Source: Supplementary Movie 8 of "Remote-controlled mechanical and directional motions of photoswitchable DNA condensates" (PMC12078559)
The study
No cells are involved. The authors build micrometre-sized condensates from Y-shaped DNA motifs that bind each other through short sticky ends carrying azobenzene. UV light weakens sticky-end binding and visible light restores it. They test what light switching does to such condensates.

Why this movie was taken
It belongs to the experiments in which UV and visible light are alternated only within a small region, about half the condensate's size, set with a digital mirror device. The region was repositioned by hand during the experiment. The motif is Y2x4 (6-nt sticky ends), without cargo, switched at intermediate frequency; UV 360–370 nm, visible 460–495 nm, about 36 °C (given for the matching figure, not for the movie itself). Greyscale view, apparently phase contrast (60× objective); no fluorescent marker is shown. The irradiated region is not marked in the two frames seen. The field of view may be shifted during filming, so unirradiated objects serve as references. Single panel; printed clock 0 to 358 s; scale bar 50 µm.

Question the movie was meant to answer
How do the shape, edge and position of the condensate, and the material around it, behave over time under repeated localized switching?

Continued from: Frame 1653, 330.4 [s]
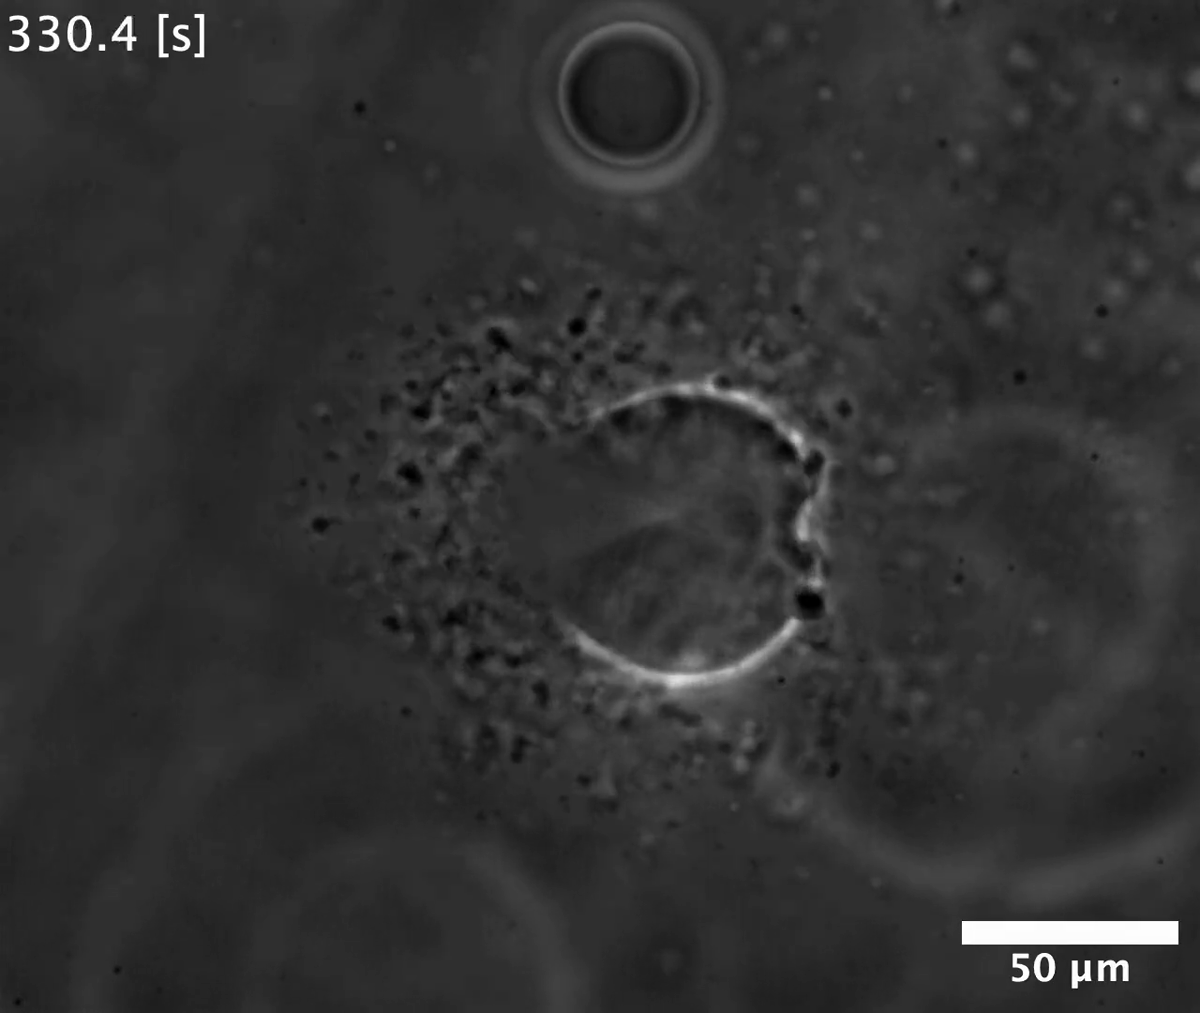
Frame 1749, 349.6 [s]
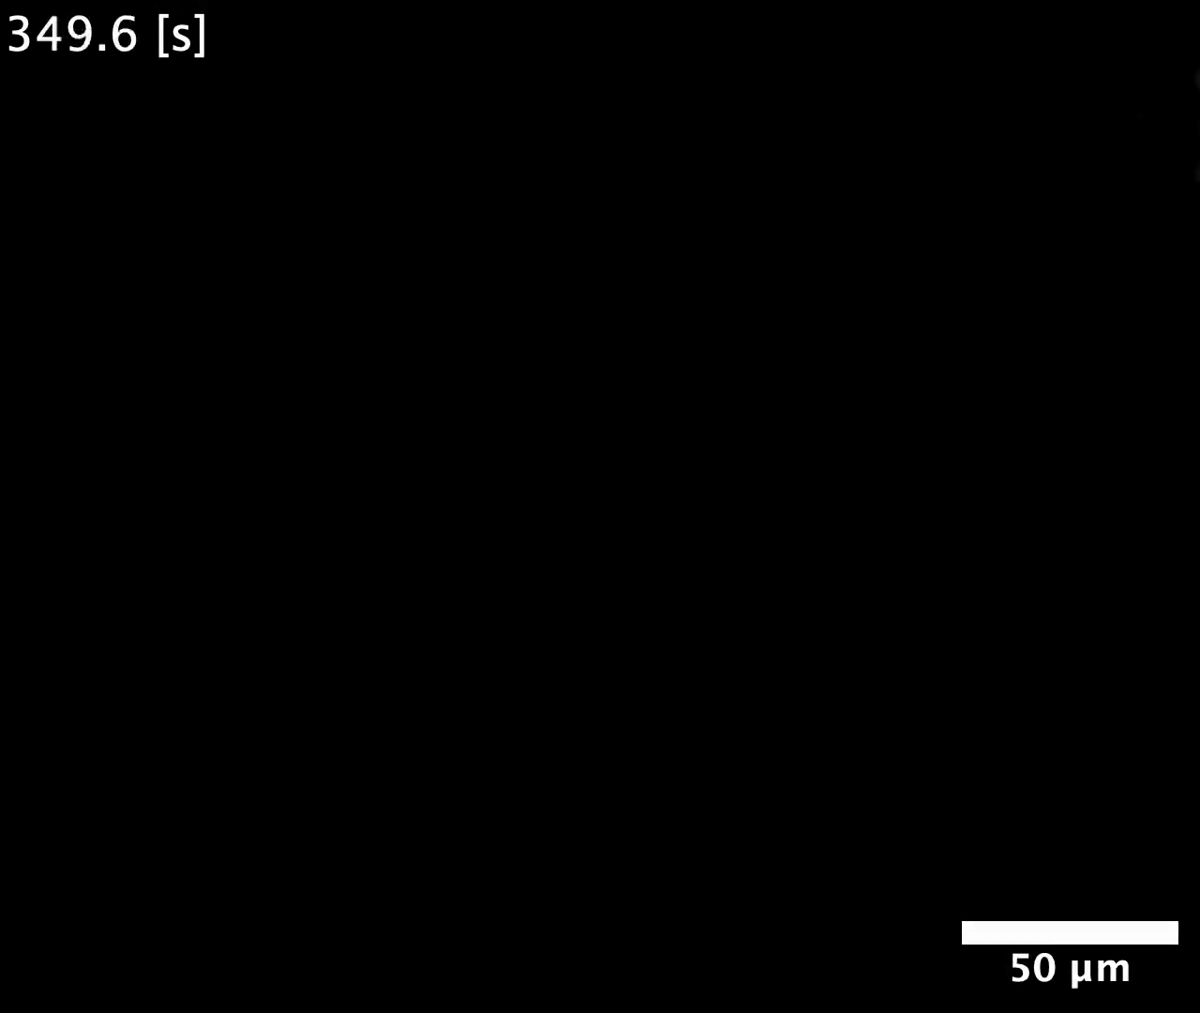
The condensate re-pairs its mouth, takes one more forward step, and then begins to loosen again. The mouth is still about 44–46 µm wide at 333.6 s, when haze fills it and the cleft and the whole field brightens, as expected if visible light comes on; two more flashes follow at 337.2 and 340.8 s. The mouth narrows to about 33 µm by 340.0 s while the rear shoulder advances about 4 µm against the neighbouring droplet, and a slower 2–3 µm follows by about 347 s.

Fine specks fill the cleared cleft and gather by 346.0 s into a beaded band nearly bridging the broken ends, probably recondensed DNA rebuilding the front. The wedge shrinks to a short streak, and dark strands link one broken end to the grains. From 347.4 s, as a faint, even brightening probably marks UV, the band dissolves within about a second and the mouth clears to roughly 45 µm by 349.2 s. The shoulder has not slipped back by then, so the gain outlasts the first moments of loosening, though 2 s is a short test.

The rear wall straightens again, supporting stretching during closure. The body narrows about 3 µm, which could be tightening or DNA loss. At 349.6 s the viewing light is blocked, so its state is unknown.

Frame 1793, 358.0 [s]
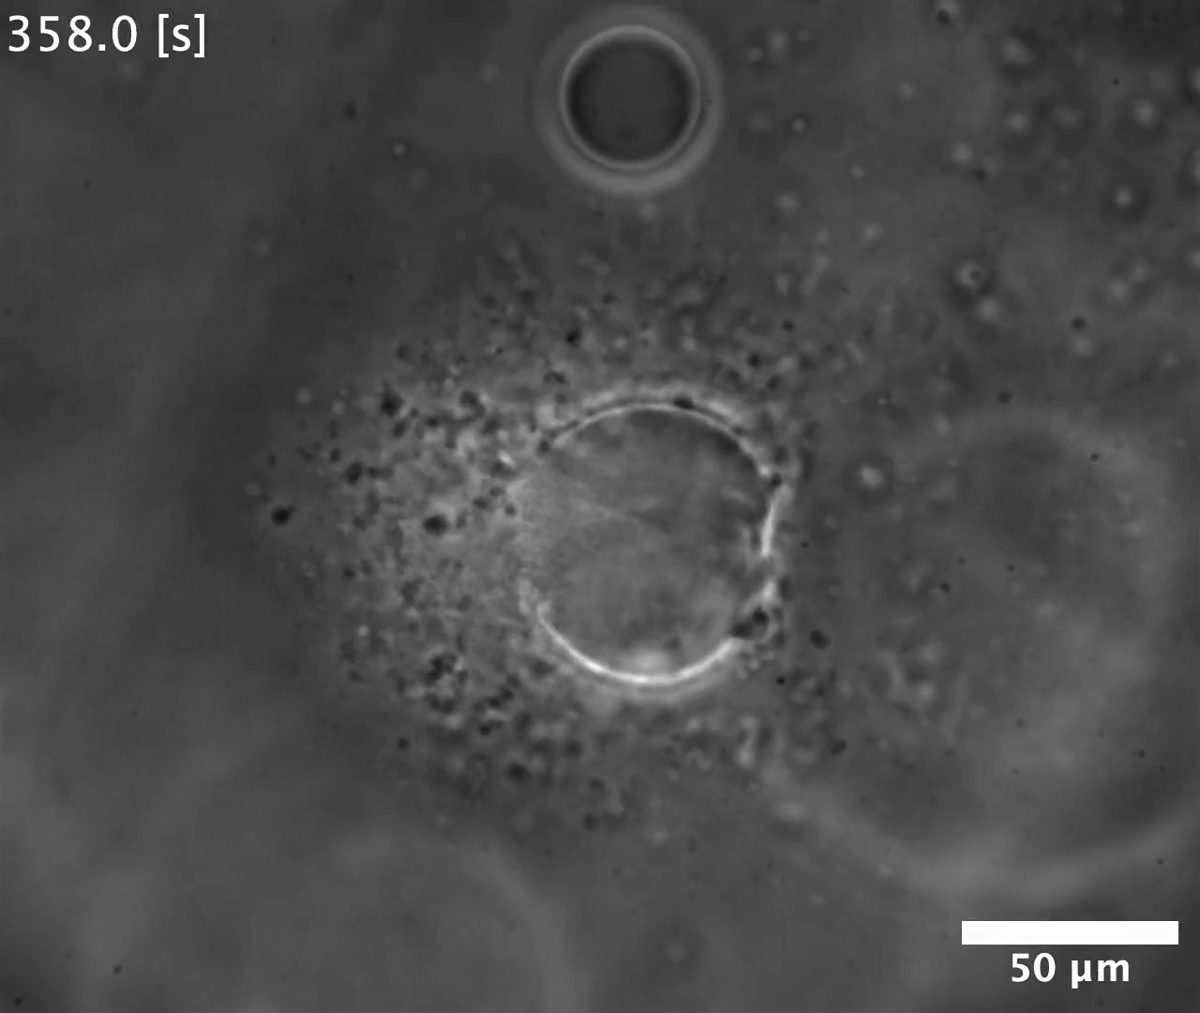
The condensate completes a last loosening and re-pairing cycle, and again steps forward only as it re-pairs. Its mouth has reopened to about 50–54 µm by 350.8–352.8 s, with the cleft cleared of grains. Haze and field brightening then appear, as expected if visible light comes on, and the mouth closes to about 35 µm by 355.2 s. The rear shoulder moves roughly 4 µm forward against the neighbouring droplet, and a grain far ahead follows by about 3 µm. A fine beaded band bridges the mouth and persists to 358.0 s, probably recondensed DNA rebuilding the front, while the inward streaks weaken, as if tension or flow is easing.

During closure the body narrows from about 68 to 64 µm, and one side wall separates from a bright, speckled band left outside it. Inward tightening probably peels off weakly attached network, though tilt or focus could contribute to the doubled contour. The rear wall straightens again.

The condensate ends at about 58 by 64 µm, against 70 by 85 µm initially, surrounded by grains: repeated local switching has moved it, but probably at the cost of shed DNA.

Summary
The condensate is a cell-free network of Y-shaped DNA held together by azobenzene-bearing sticky ends. UV weakens these bonds and visible light restores them. It starts as a smooth, closed body of about 70 by 85 µm at 0 s. From about 3 s one flank loses its edge, probably as UV frees motifs, then partly closes and reopens through many cycles, roughly 12 s apart mid-movie. Fine grains appear as the flank closes, probably released motifs recondensing. After an initial outward shift of about 3 µm, the body advances from about 21 s, mainly during closure, in steps of about 3–9 µm, and stalls or slips during opening. It moved roughly 120 µm toward the loosened flank relative to the neighbouring droplet, fastest between 229 and 252 s. It paused around 271–291 s, when no visible flash came, and slipped back about 4 µm at 83 s and 5–6 µm near 304 and 328 s. A rear kink at 182 s became a crumpled wall by 268 s. The condensate ended at about 58 by 64 µm, surrounded by debris.

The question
The movie answers the descriptive question clearly and the mechanism only partly. Under repeated switching, the edge is lost and rebuilt locally while most of the rim stays sharp (0, 79.2 and 182.4 s). The body shrinks and its rear deforms (268.0 and 358.0 s). It travels toward the switched flank while the outer arc and neighbouring droplet keep their relative positions. Around it, grains clear near the mouth and return, while coarser aggregates survive and trail. Forward steps coincide with closure at 45.6–48.4, 88.8–95.2, 229.6–236.8 and 352.8–355.2 s. The light is not labelled, but it leaves traces. Brief flashes, strongest in a spot about 50–60 µm wide at the mouth, are almost certainly visible light: after 20 s, 29 of 30 were followed by an advance, the exception being at 76.8 s, when the flank was already sealed. The paper's Movie 10 shows similar spots before closure. Much fainter, even brightenings precede many openings and probably mark UV. Network pull and solution flow cannot be separated.

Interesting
1. A free particle ahead moves forward during closure and back during opening (252–330 s), yet the condensate keeps much of its gain in most cycles. Solution flow may reverse each cycle while viscosity, debris or the glass limits recoil. Larger slips at 83, 304 and 328 s start as UV probably comes on, so stored tension may sometimes be released. The coupling is fairly certain, the cause is not. Tracer beads, passivated glass and separately varied UV and visible durations would test it.

2. The rear wall, far from the mouth, kinks, dents and crumples, only partly recovering. Tension may cross the network faster than sticky ends rearrange, so the wall behaves elastically. The deformation is clear; tension is a moderate-confidence guess. Embedded beads to map strain, and shorter sticky ends that relax faster, could test it.

3. Coarse grains outlast openings that clear finer ones, as the body's outline loses nearly 40% of its area. DNA may become trapped in slow-dissolving aggregates, limiting travel. Survival is clear; DNA loss is likely, but flattening or focus may contribute. Labelled motifs and three-dimensional volume measurements, plus longer or wider UV exposure, would test this.

